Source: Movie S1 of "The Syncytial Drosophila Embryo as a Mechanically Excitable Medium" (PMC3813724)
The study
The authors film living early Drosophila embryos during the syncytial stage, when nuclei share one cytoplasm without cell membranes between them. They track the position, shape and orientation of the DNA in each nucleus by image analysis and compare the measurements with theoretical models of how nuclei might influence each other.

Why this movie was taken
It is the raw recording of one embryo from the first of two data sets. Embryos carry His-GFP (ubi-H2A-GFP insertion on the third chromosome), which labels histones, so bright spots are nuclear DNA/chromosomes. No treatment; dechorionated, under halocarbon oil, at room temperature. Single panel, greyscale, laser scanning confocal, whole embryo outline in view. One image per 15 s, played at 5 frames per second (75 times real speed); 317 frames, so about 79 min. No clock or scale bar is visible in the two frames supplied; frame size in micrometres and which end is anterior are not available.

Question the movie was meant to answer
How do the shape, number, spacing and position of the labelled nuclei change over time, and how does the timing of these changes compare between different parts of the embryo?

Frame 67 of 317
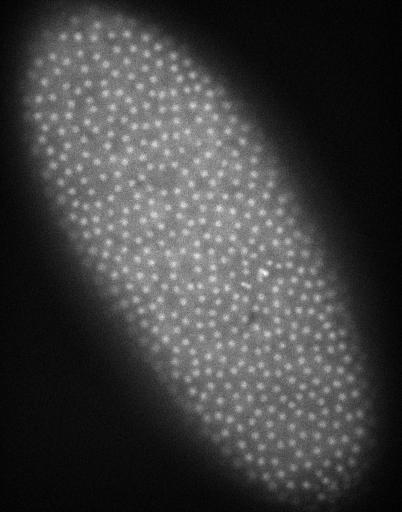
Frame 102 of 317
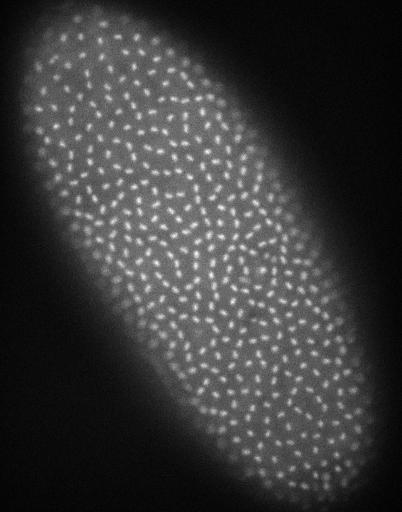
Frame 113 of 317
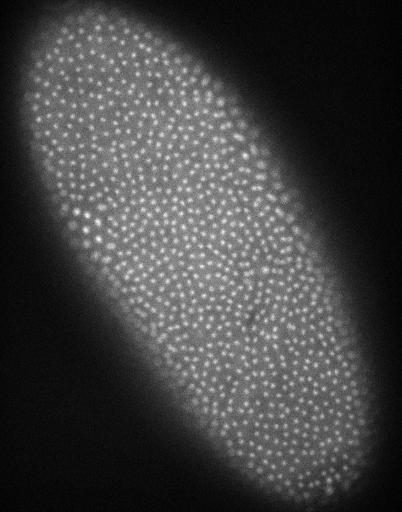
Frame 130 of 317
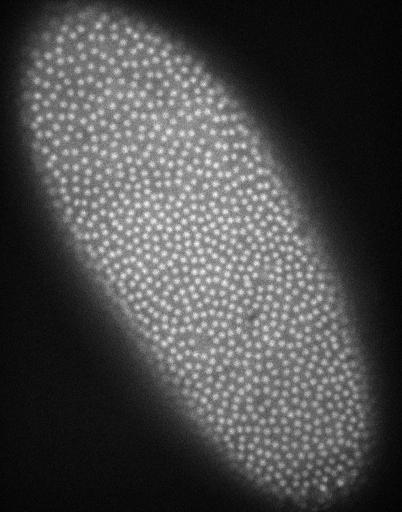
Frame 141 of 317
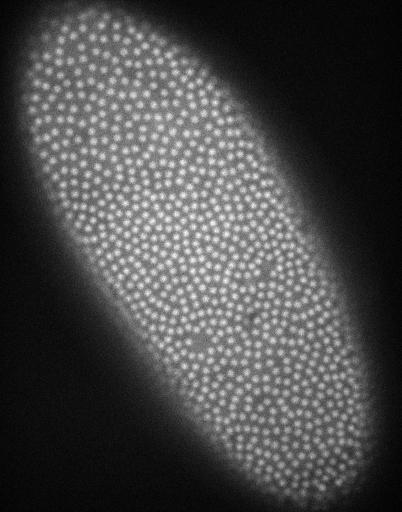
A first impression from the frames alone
Nuclear failures and gaps recur close to one fixed surface mark. Seen: a bright unresolved cluster lies a few nuclei from the fixed mark in 64-91 and dims by about 100-102. Gaps sit on either side of the mark in 141-182. After the next division a different bright cluster appears directly beside the mark (214-226) and fades. Inference: damaged or thin cortex, or a local cytoplasmic defect, may raise the chance of failed segregation in neighbouring nuclei cycle after cycle, rather than failures being random. The notes treat these events separately; their shared neighbourhood is not explained. This is one embryo, and a separate early flank clump (10-22) arose far from the mark.

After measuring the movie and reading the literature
Failed nuclei near a dark spot, link unproven
In one fly embryo, three separate small groups of nuclei misbehaved at division and two left lasting holes; three of the four trouble spots counted lie near a fixed dark mark, but that is too few to show that the mark matters.

Whether the dark mark causes nuclear failure cannot be tested here: there is one embryo, one focal plane and no companion movie. What can be counted is that 3 of 4 founding sites of trouble, or 3 of 5 if an early distant gap is included, lie within 60 px of it.

The mark stays at (252,316) while nuclei move past it by up to 8 px. Nuclei there look shaded, so a hole at the mark itself is not counted.

Site A starts before the reader's first frame. A dark patch that moves with the nuclei lies beside a metaphase plate at frames 1-3, followed by crowding. After mitosis 11 a clump remains unresolved, bright through cycle 12 and faded by 110, and a gap lies there in cycle 13. Thus the clump and one of the later gaps are probably one event seen twice. Site B is the clearest: a single nucleus dims at metaphase 11, does not divide when its neighbours do, recovers, then fades to 0.14 of their contrast by frame 105; a hole persists. At site C, two nuclei in a tightly packed group are dim at metaphase 13, and a bright cluster follows, peaking at 220. Sinking and DNA damage are inferred.

Is the mark special? With the mark and 60 px fixed in advance, p is 0.012-0.025; the median-distance test gives 0.015-0.027, and persistent cycle-13 gaps also favour it (2 of 2, p=0.029; 3 of 5, p=0.027). These go against chance. But the sites were picked by eye, other radii give 0.06-0.15, cycle-14 gaps show nothing significant, and if any centre could have been noticed p is 0.26-0.49 at 60 px. Local division timing at the mark is not delayed. I leave the mark's role at about 10-12%.

Crowding is a stronger lead: 8 of 82 of the tightest-spaced nuclei are dim at metaphase against 7 of 779 others. Yet 74 of 82 are not dim, B was not tight by nearest neighbour, and crowding may follow failure.

The paper's supplement already mentions packing defects where 'a nucleus did not divide in an earlier cycle'; Figures 1-3 do not map them. PMC13197460 describes failed division, expulsion, crowding and clustered holes, chiefly at 29 C. The biology is known; only a link to one mark would be new, and it is not shown.

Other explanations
1. Local cortical defect at the mark (~12%). For: 3 of 4 (or 5) founding sites within 60 px; all fixed-mark median-distance tests p 0.015-0.039 for sites and cycle-13 gaps. Against: radius 50 and 80 px give 0.06-0.15; free centre 0.26-0.49 at 60 px; cycle-14 persistent gaps not significant; metaphase dim-peak tests p 0.54 and 0.077 (noisy); tissue at the mark is not late in mitoses 11-13 (rank 0.44, 0.44, 0.37), though local averages cannot exclude one disturbed nucleus there. The mark could be on the overlying membrane.
2. Crowding (~40% as a contributor). For: pooled over three cycles, 8 of 82 tightest-spaced nuclei are dim at metaphase, against 7 of 779 others; C is among the tightest. Against: 74 of 82 crowded nuclei are not dim; B is not tight by nearest neighbour (rank 0.85, 0.91), A mixed (0.02 nearest, 0.35 for six neighbours). Crowding may follow failure; the dim list was not checked by eye and includes the mark and possibly registration misses.
3. A dark inclusion moving with nuclei caused A (~30% for A only): precedes failure, but n=1 and could be a result.
4. Late division where waves meet (~8%): A rank 0.99 in mitosis 11, partly its own failure; B 0.56, 0.70; C 0.35-0.37.
5. Yolk, debris or focus: unlikely for A and B, followed from nuclei; ~25% for the bright phase of C.
6. Shading: explains the hole at the mark only.

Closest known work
Nearest: PMC13197460 (passages opened). Same: nuclei that fail to divide in cycles 11-13, expulsion, gaps, crowding, local clusters of failure. Differs: clusters and blastoderm holes mainly at 29 C, in late-dividing central regions; no surface mark. Left as new: only the possible closeness of failures to one fixed mark, unproven.
PMC5374399 (passages opened): chromosome collisions in haploid mutants, none among 1015 wild-type nuclei of 3 embryos; crowding judged unlikely to be their cause.
PMC10153138 (abstract only): weak pseudo-cleavage furrows, spindle collisions, fallout after knockdown.
PMC3813724 File S1: packing defects from an undivided nucleus.
Searches 19-21, 27, 28, 31, 33 found nothing on repeated failures at one cortical spot; open-access only.

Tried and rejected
LoG dim-nucleus search: metaphase 11 swamped by false peaks (68 'low'), not used; metaphases 12 and 13 gave p 0.54 and 0.077 for closeness to the mark. Early cycle-14 gaps (29, 9 within 60 px, p=0.015) favoured the mark but mostly did not persist. Window brightness for B replaced by tracking. Tracing C to a crowded pair beside the mark in cycle 12 failed through frames 109-117. My first statement that equally crowded nuclei elsewhere did not fail had not been tested; now tested, and crowding is enriched among dim nuclei. Wave-lag tested, does not cover C. The four site coordinates were chosen by eye.

